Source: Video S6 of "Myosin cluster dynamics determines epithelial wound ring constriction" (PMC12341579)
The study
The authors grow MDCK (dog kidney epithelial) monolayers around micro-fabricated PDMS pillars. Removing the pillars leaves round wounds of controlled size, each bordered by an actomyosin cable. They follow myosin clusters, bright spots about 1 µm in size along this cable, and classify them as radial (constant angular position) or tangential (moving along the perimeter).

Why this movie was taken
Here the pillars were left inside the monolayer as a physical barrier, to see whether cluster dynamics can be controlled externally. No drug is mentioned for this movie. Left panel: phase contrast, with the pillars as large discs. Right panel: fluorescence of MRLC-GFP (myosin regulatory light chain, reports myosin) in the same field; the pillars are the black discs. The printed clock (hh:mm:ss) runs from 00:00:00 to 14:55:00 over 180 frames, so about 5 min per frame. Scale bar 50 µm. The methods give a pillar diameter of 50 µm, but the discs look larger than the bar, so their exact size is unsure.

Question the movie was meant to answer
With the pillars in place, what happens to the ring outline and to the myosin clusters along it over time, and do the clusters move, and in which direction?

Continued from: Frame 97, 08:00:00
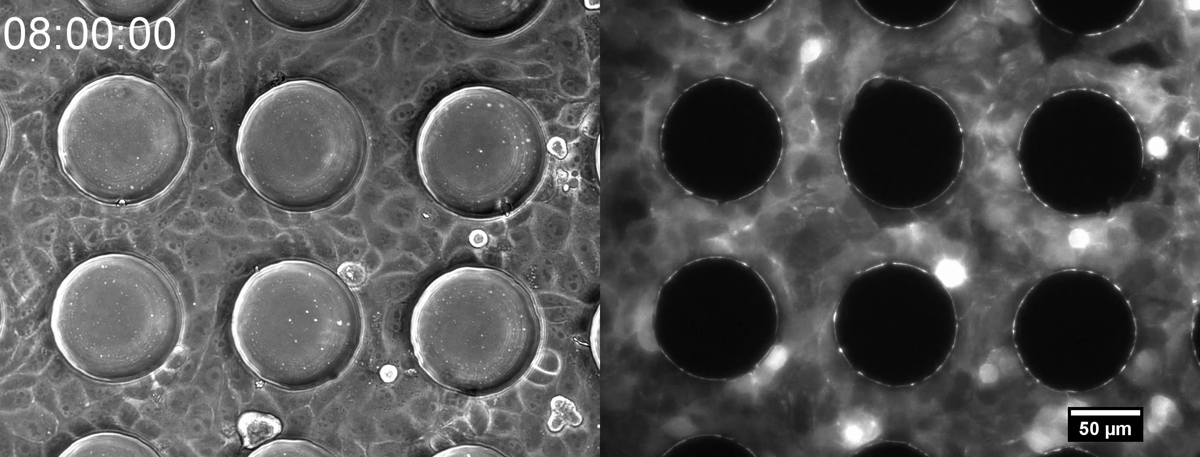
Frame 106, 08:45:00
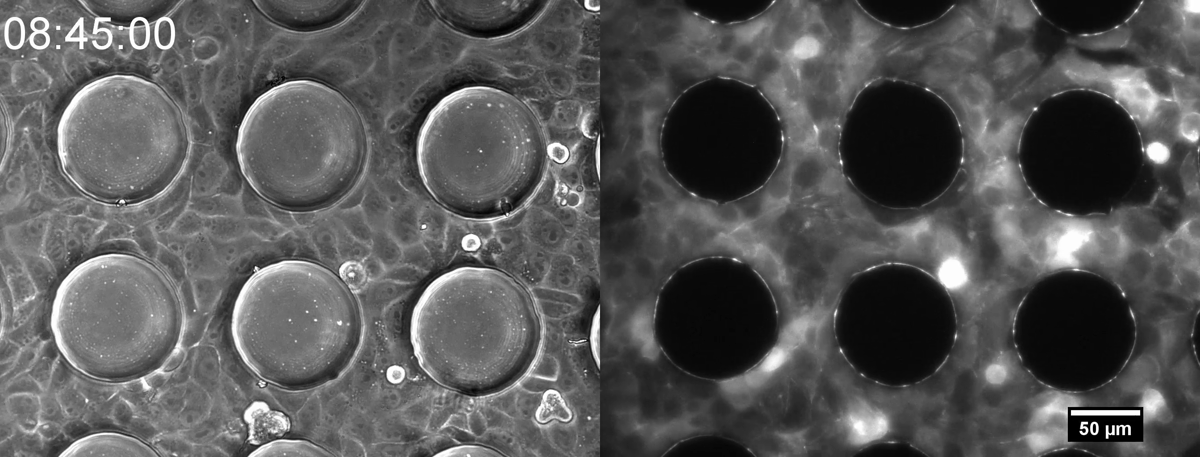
The edge cells complete the repair of the upper-middle ring: its remaining bump flattens gradually, leaving a nearly circular outline by 08:45. With the pillar still present, the edge has returned to the obstacle rather than advancing past it, so the detachment was a slow, reversible local failure. The cluster at the border of the dim-cable cell slides another 8 µm or so clockwise along this ring.

Between the two right-hand pillars, cells around the rounded, phase-bright body gain MRLC-GFP from about 08:15, and by 08:40 the signal merges into an irregular bright mass that reaches toward the lower ring. Neighbours are probably contracting around a loosely attached or dying cell, though cell thickness and overlap could also raise the signal. The lower-right ring stays round beneath it, so this activity does not visibly deform the cable.

On that ring, upper-right beads strengthen into short streaks by 08:40, with some small shifts along the rim, while the left-hand cluster keeps its angle. On the upper-right ring, a lower cluster drifts clockwise toward its neighbours. The dim area beside that ring persists with its small spur.

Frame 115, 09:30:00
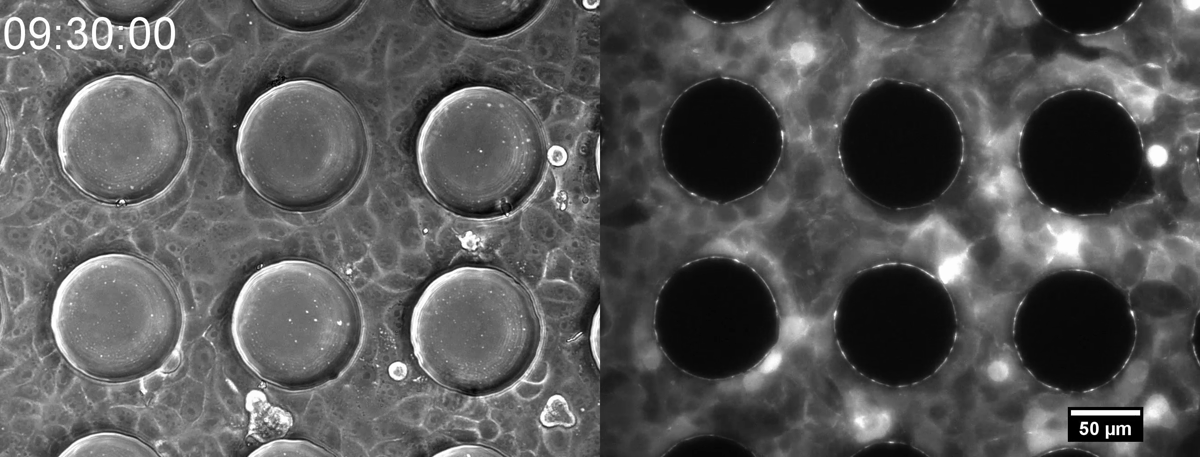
The epithelium sheds cells between the pillars while the rings hold their shape. The ruffled sphere beside the lower-middle ring is present until 09:10 but gone from phase contrast by 09:15. It leaves small debris and a shrinking MRLC-GFP focus, onto which bright junctional lines converge by 09:30. This completes the extrusion suspected earlier: neighbours have probably drawn their actomyosin together to seal the site.

Between the right-hand pillars, the phase-bright body stays rounded until about 09:20, then breaks into irregular fragments by 09:30, favouring apoptosis. Beneath it, the diffuse myosin mass sharpens into a compact star with radiating lines, better evidence for neighbour contraction than brightness alone. A rounded cell outside the upper-right ring likewise collapses into granules and a small remnant from about 09:00.

The rims are not pulled off their pillars by these nearby contractions. On the upper-right ring, clusters travel: an upper-left one slides counterclockwise by about 17 µm after 08:50, and the lower-left one creeps about 6 µm clockwise, so the two approach each other along the left flank. Its dim neighbour persists.

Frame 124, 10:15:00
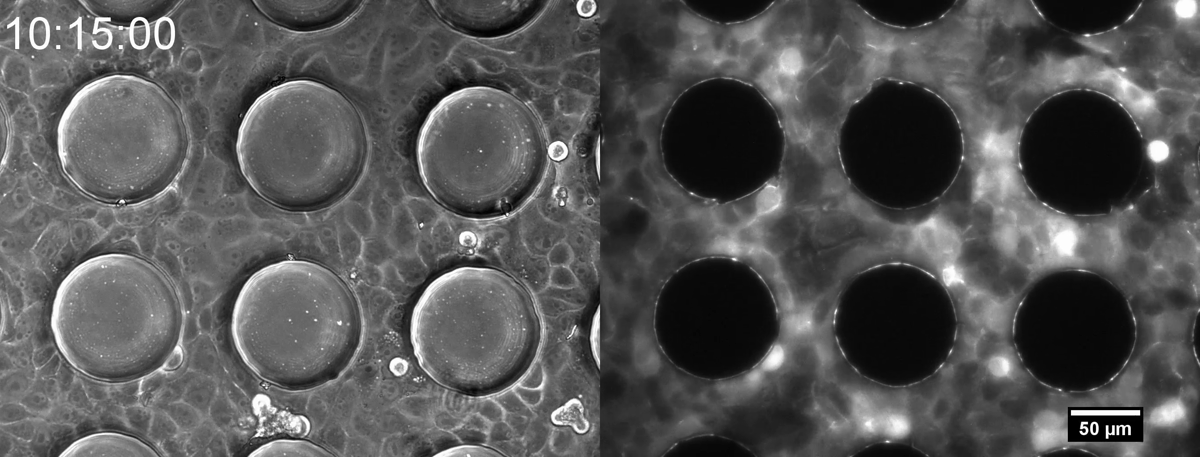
The cells around the pillars go through a round of contraction and relaxation while most rings stay circular. At the extrusion site between the upper-middle and lower-middle pillars, the MRLC-GFP remnant shrinks to a small star by 10:15, as expected if neighbours finish sealing and relax. A separate cell between the lower-left and lower-middle pillars compacts into a bright focus at 09:40–09:45, then dims by 10:15: a brief contraction of its own, or a thickening. The star between the right-hand pillars loses its radiating lines by about 10:10 but keeps its bright core, so the neighbours' pull has probably eased while a dense remnant or thick cell remains.

Beside the lower-right ring, a bright polygonal cell develops a narrow MRLC-GFP bar across its middle at 10:00, which shrinks to a spot by 10:10. This fits cytokinesis, with myosin constricting the cleavage furrow, though daughters are hard to outline. The ring alongside stays round; its right-hand bead strengthens by 09:40 and weakens by 10:00 near the same angle. On the upper-right ring the upper-left cluster slides a further 6 µm counterclockwise, dimming as it goes.

The upper-left ring gains a small outward corner, about 3 µm deep, from about 10:00, where a rounded, bright-edged body appears, perhaps a bleb or a locally detached cell.

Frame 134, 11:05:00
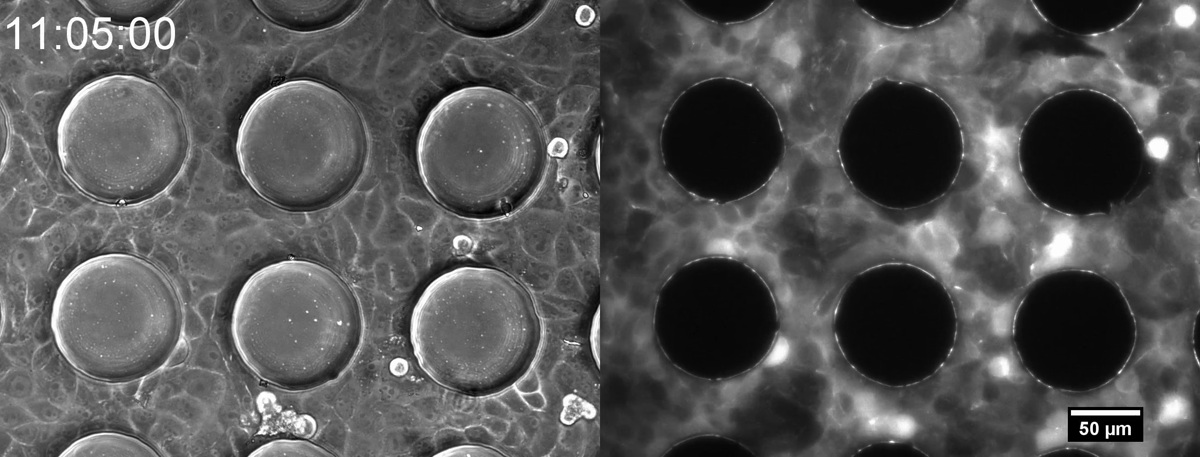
The edge cells restore the upper-left ring: its outward corner flattens within about 10–15 minutes and the bright-edged body beside it dims and flattens over the following half hour, leaving a nearly circular rim by 11:05. A bleb retracting or a detached cell spreading back would both fit. This is another small, reversible edge failure, repaired far faster than the large corner on the upper-middle ring.

Between the right-hand pillars, the dense MRLC-GFP core persists and, by 11:05, stretches obliquely toward the lower ring, with a bright streak reaching close to its rim. Neighbours are probably pulling on the remnant of the dying cell, or a junction there is contracting; the phase-bright remains above it shrink meanwhile. The rim itself stays round.

The bright focus beside the lower-middle ring fades by about 10:40, probably local relaxation.

On the upper-right ring, left and lower-left beads flicker in intensity at nearly constant angles. A bright cluster on the lower right of the lower-right ring behaves differently, sliding counterclockwise by about 7 µm. Stationary and moving clusters thus coexist. The upper-right ring's weakly labelled flank and spur persist.

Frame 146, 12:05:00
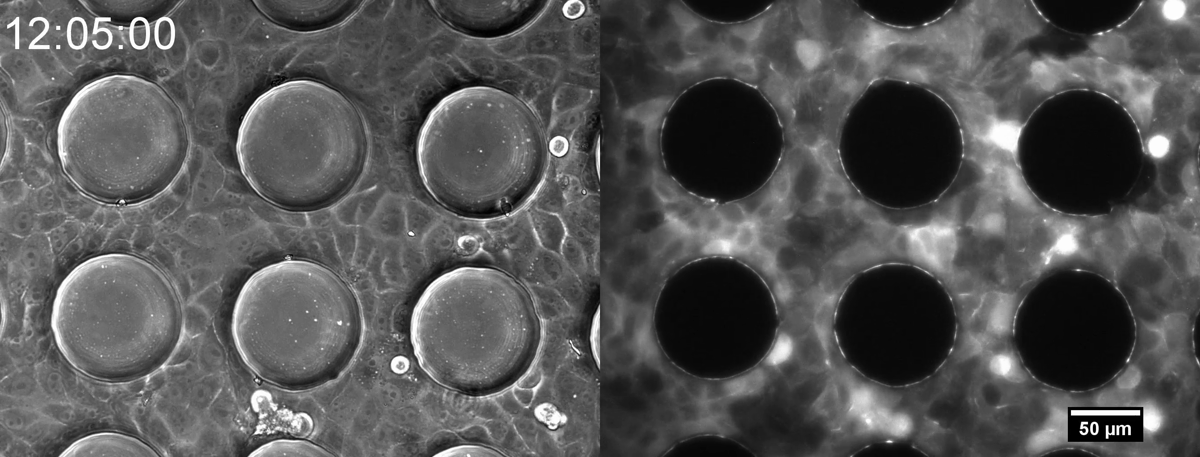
The cells between the right-hand pillars keep contracting around the dying cell's remnant, but their pull now gathers into narrow links. The broad MRLC-GFP mass condenses from about 11:25 into a compact core, with a beaded streak pointing toward the lower-right ring and, by 11:45, a shorter extension on the opposite side. By 12:05 the extension has faded and the streak is shorter. This fits tension along a few actomyosin-rich junctions that then partly relaxes, although the remnant itself could be deforming. Its phase-bright body flattens by about 11:25 but persists, so clearance is incomplete.

Beside the upper-right ring, a second bright area intensifies from about 11:25 and compacts against the rim, through contraction or perhaps cell rounding. Neither site visibly dents a ring. On the opposite flank, where a rounded bright body touches the upper-right rim, the cable is drawn into a small outward point.

On the lower-right ring, the lower-right cluster brightens and keeps sliding counterclockwise, about 10 µm further by 12:05. That makes roughly 17 µm since 10:20, a steady tangential movement of about 10 µm per hour. Upper-right streaks on this ring weaken in place. The upper-right ring's dim flank and spur persist.

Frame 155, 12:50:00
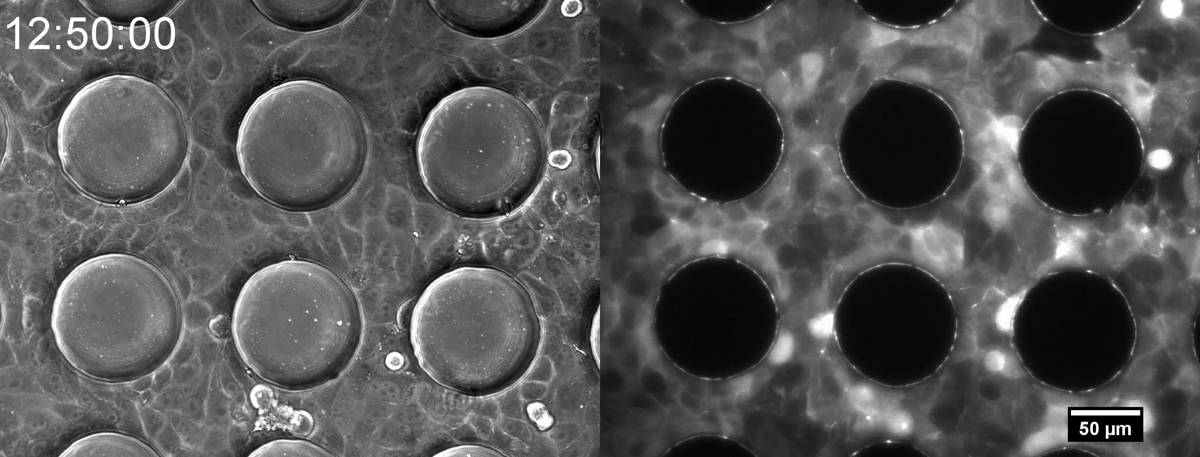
The cells along two lower rings contract or round up against their pillars. Beside the lower-right ring, MRLC-GFP sharpens into junctional lines by 12:35, and the adjoining cell compacts into a bright mass against the rim by 12:50. A rounded, bright body similarly appears beside the lower-middle ring by 12:30. Early extrusion, blebbing or mitotic rounding could explain either. Both rings stay essentially round.

Between the right-hand pillars, the phase-bright remnant flattens into granules by about 12:40 and its myosin core dims, so clearance is probably nearly complete. A neighbouring cell gains a bright outline from 12:15 that breaks into scattered foci by 12:45, perhaps through junctional contraction followed by collapse.

Under the partly visible top-right ring, a dark area widens from about 12:30, with myosin beads along its far border: probably a local edge retreat, though a weakly expressing cell could look similar. The upper-right ring's dim flank narrows and its spur shrinks. On the lower-right ring two clusters now slide in the same counterclockwise sense, the lower-right one by a few micrometres and a bottom one by nearly 10 µm, while most attached beads elsewhere stay put.

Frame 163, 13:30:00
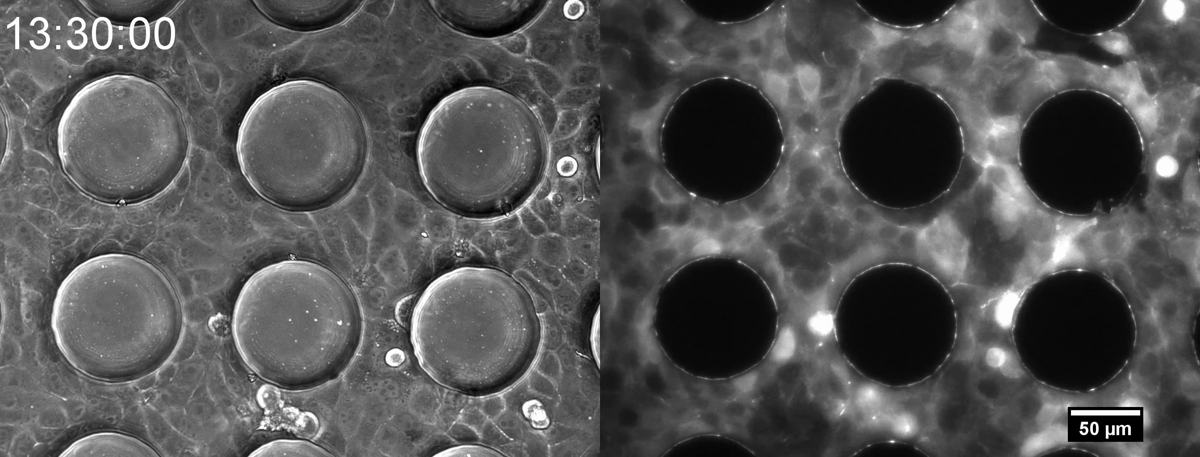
The cells beside the upper-right ring relax on one flank and reshape on another. The compact MRLC-GFP mass against its left rim dims gradually from about 13:05. A junctional focus farther from the pillar, toward the upper-middle ring, sharpens with radiating lines. This fits contraction easing at the rim while tension gathers at a shared junction, though a thick cell flattening would also dim the mass.

On the lower-right flank, the dim area that had narrowed widens again from about 13:10, leaving a ragged dark strip with myosin spurs by 13:30. A lens-shaped cell is visible against the pillar there in phase contrast at 13:10, and a faint myosin line still hugs the pillar. So this is probably a weakly expressing cell that keeps changing shape rather than bare substrate.

Below this ring, the scattered foci fade by about 13:10, while the bright core sharpens into an oblique streak reaching toward the rim by 13:25, probably renewed junctional pulling. The dark area under the top-right ring persists, with a bright body appearing at its far end.

The ring outlines hold. A right-hand bead on the upper-right ring brightens at nearly the same angle, while the bottom cluster on the lower-right ring continues its slow counterclockwise slide.

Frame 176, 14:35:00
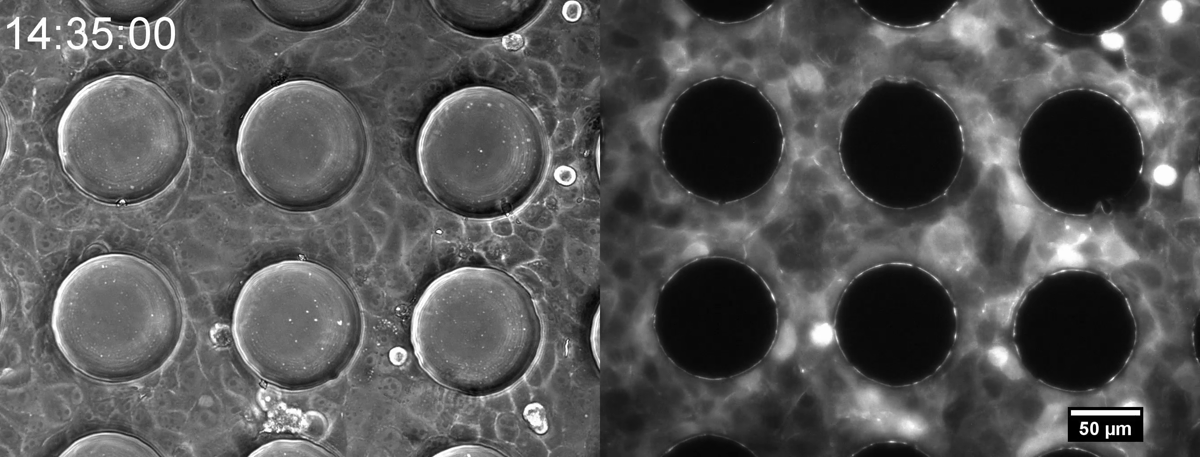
The cells shed or lose the bright body pressed against the lower-right ring. Its MRLC-GFP mass stays intense until 13:50 but is gone by 14:00, as is the phase-bright body, leaving debris. So abrupt a loss favours detachment or lysis over mitotic rounding, and the ring stays circular beside it.

Above this ring, the oblique streak reaching toward the upper-right rim shortens from about 14:00, with a separate spot beyond its tip. It has probably broken or retracted as tension eased; the junctional focus near the upper-middle ring also fades.

The upper-right ring's dim flank broadens again but keeps about twice the signal inside the pillar, and the faint line along the pillar is still traceable. This favours a thin or weakly expressing cell over a real gap. A bead brightens where the strongly labelled cable meets this flank by 14:25, probably local myosin accumulation at a cable end. On the lower-right ring, the bottom cluster slides counterclockwise by about 14 µm in this hour, the clearest tangential movement of the interval.

Under the top-right ring, the dark area narrows while the body at its end rounds and brightens, suggesting neighbours are closing it.

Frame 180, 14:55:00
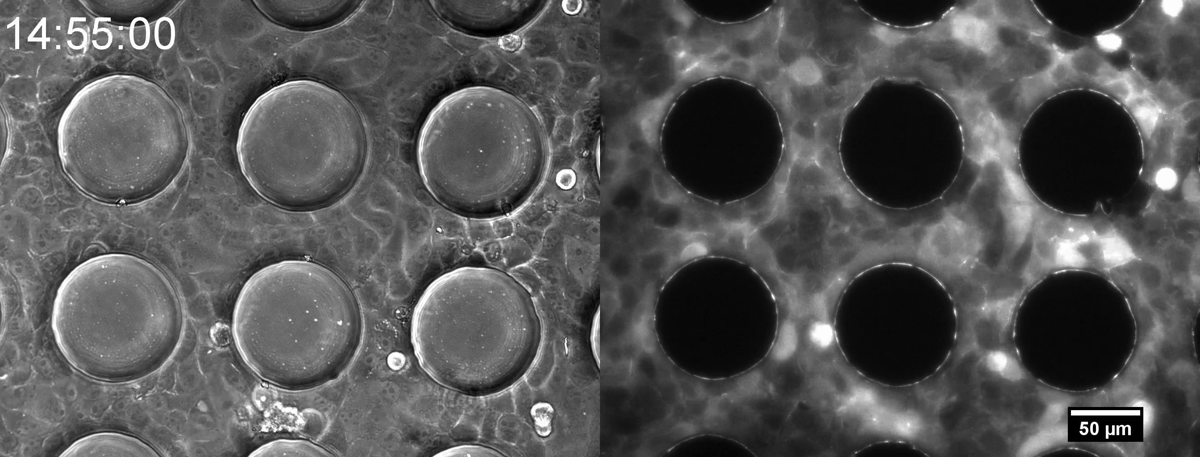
The cells between the right-hand pillars begin another local contraction as the older one fades. The oblique streak there retracts into its bright base, while the adjoining triangular cell, already brightening at 14:35, keeps gaining MRLC-GFP. By 14:50 its border toward the lower-right ring has sharpened into a bright, taut-looking line running from its pointed outer tip toward the rim. Tension has probably shifted to this junction, although thickening of the cell could also raise its overall signal. The ring stays round.

The dim flank beside the upper-right ring remains, with its spur, probably a weakly expressing cell rather than an open gap.

Most beads keep nearly the same angles through these 20 minutes, though the bottom cluster on the lower-right ring creeps about 3 µm further. Across the movie, rings held by pillars neither close nor shrink and most detachments reverse. About two thirds of the beads that can be followed for 90 minutes or more stay within 5 µm along the rim, and mainly gain or lose myosin in place. A minority travel 10–25 µm, clockwise and counterclockwise about equally often. The population is thus mostly radial-like with some tangential clusters; 5-minute sampling could miss short excursions, and this movie has no pillar-free comparison.

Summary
MDCK cells bordering each PDMS pillar keep a beaded myosin ring, built from arcs of neighbouring cells, pressed against a solid obstacle. In open wounds such a cable can pull the edge inward; here no ring closes or shrinks in 14 h 55 min, and most remain nearly circular. Local failures punctuate this steady state. The upper-middle ring detaches on one side from about 02:40 and becomes a teardrop, with a corner about 25 µm deep by 04:40. A cell at its tip divides at that time, a daughter probably spreads into the corner, and the edge is back on the pillar by 08:45. Smaller deformations are shallower, as on the lower-right ring (from about 04:50, deepest at 06:50, gone by 07:15) and the upper-left ring (about 10:00–10:25). The upper-right ring's dim flank fluctuates throughout and is probably a weakly expressing cell. Between pillars, cells round up, divide, die or are shed, for example beside the lower-middle ring at 09:15, while myosin foci form and fade around them. Along the rings most clusters hold their angle, but some slide along the rim and a few merge.

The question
The outline result is clear: with pillars present, rings stay open and nearly circular (00:00, 14:55), and most departures reverse (teardrop at 03:40, shrinking corner at 07:15, restored by 11:05). Inward movement of the clusters is blocked too. Along the perimeter, about two thirds of the beads followed for at least 90 minutes stay within 5 µm and change mainly in brightness, which is radial-like behaviour. A minority move tangentially by 10–25 µm, at up to roughly 10–14 µm per hour. Examples are the upper-right ring (01:45–03:30, counterclockwise), the lower-left ring (04:00–05:40, two clusters converging and fusing), and the lower-right ring (10:20–12:05 and 13:05–14:50). Both directions are about equally common, so there is no net rotation. Bead identity is uncertain over hours, and short excursions could be missed. Beads may also be carried along as cells or their borders slide. This movie has no pillar-free comparison, so the pillar's causal role is inferred.

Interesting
1. Division at a detached edge. The upper-middle corner stops growing around the time its tip cell divides, and recovery follows. Mitotic rounding may weaken attachment and daughter spreading restore it. Confidence is low: this is one event, and detachment preceded rounding. Test: label nuclei and membranes, score many detachments, and block mitotic entry.

2. Rings tolerate nearby contraction. Myosin foci around dying or extruding cells (09:15–12:05) do not visibly dent adjacent rims. Pillar adhesion or cable tension may shield the edge. Confidence is moderate for the observation, low for the cause. Test: laser-ablate foci or trigger single-cell death at set distances, with traction imaging and varied pillar coating.

3. Clusters slide and fuse on a ring that cannot close. The lower-left pair approaches at about 12 µm per hour each and fuses near 05:30, and two upper-right clusters merge by 01:45 before moving on. Tension differences along the cable, or mutual pulling between clusters, may drive this without any change in perimeter. Confidence is high for the movement and low for the cause, since sliding cells could carry the clusters. Test: add a junction marker, image every 30 s, and ablate the cable on one side of a moving cluster.

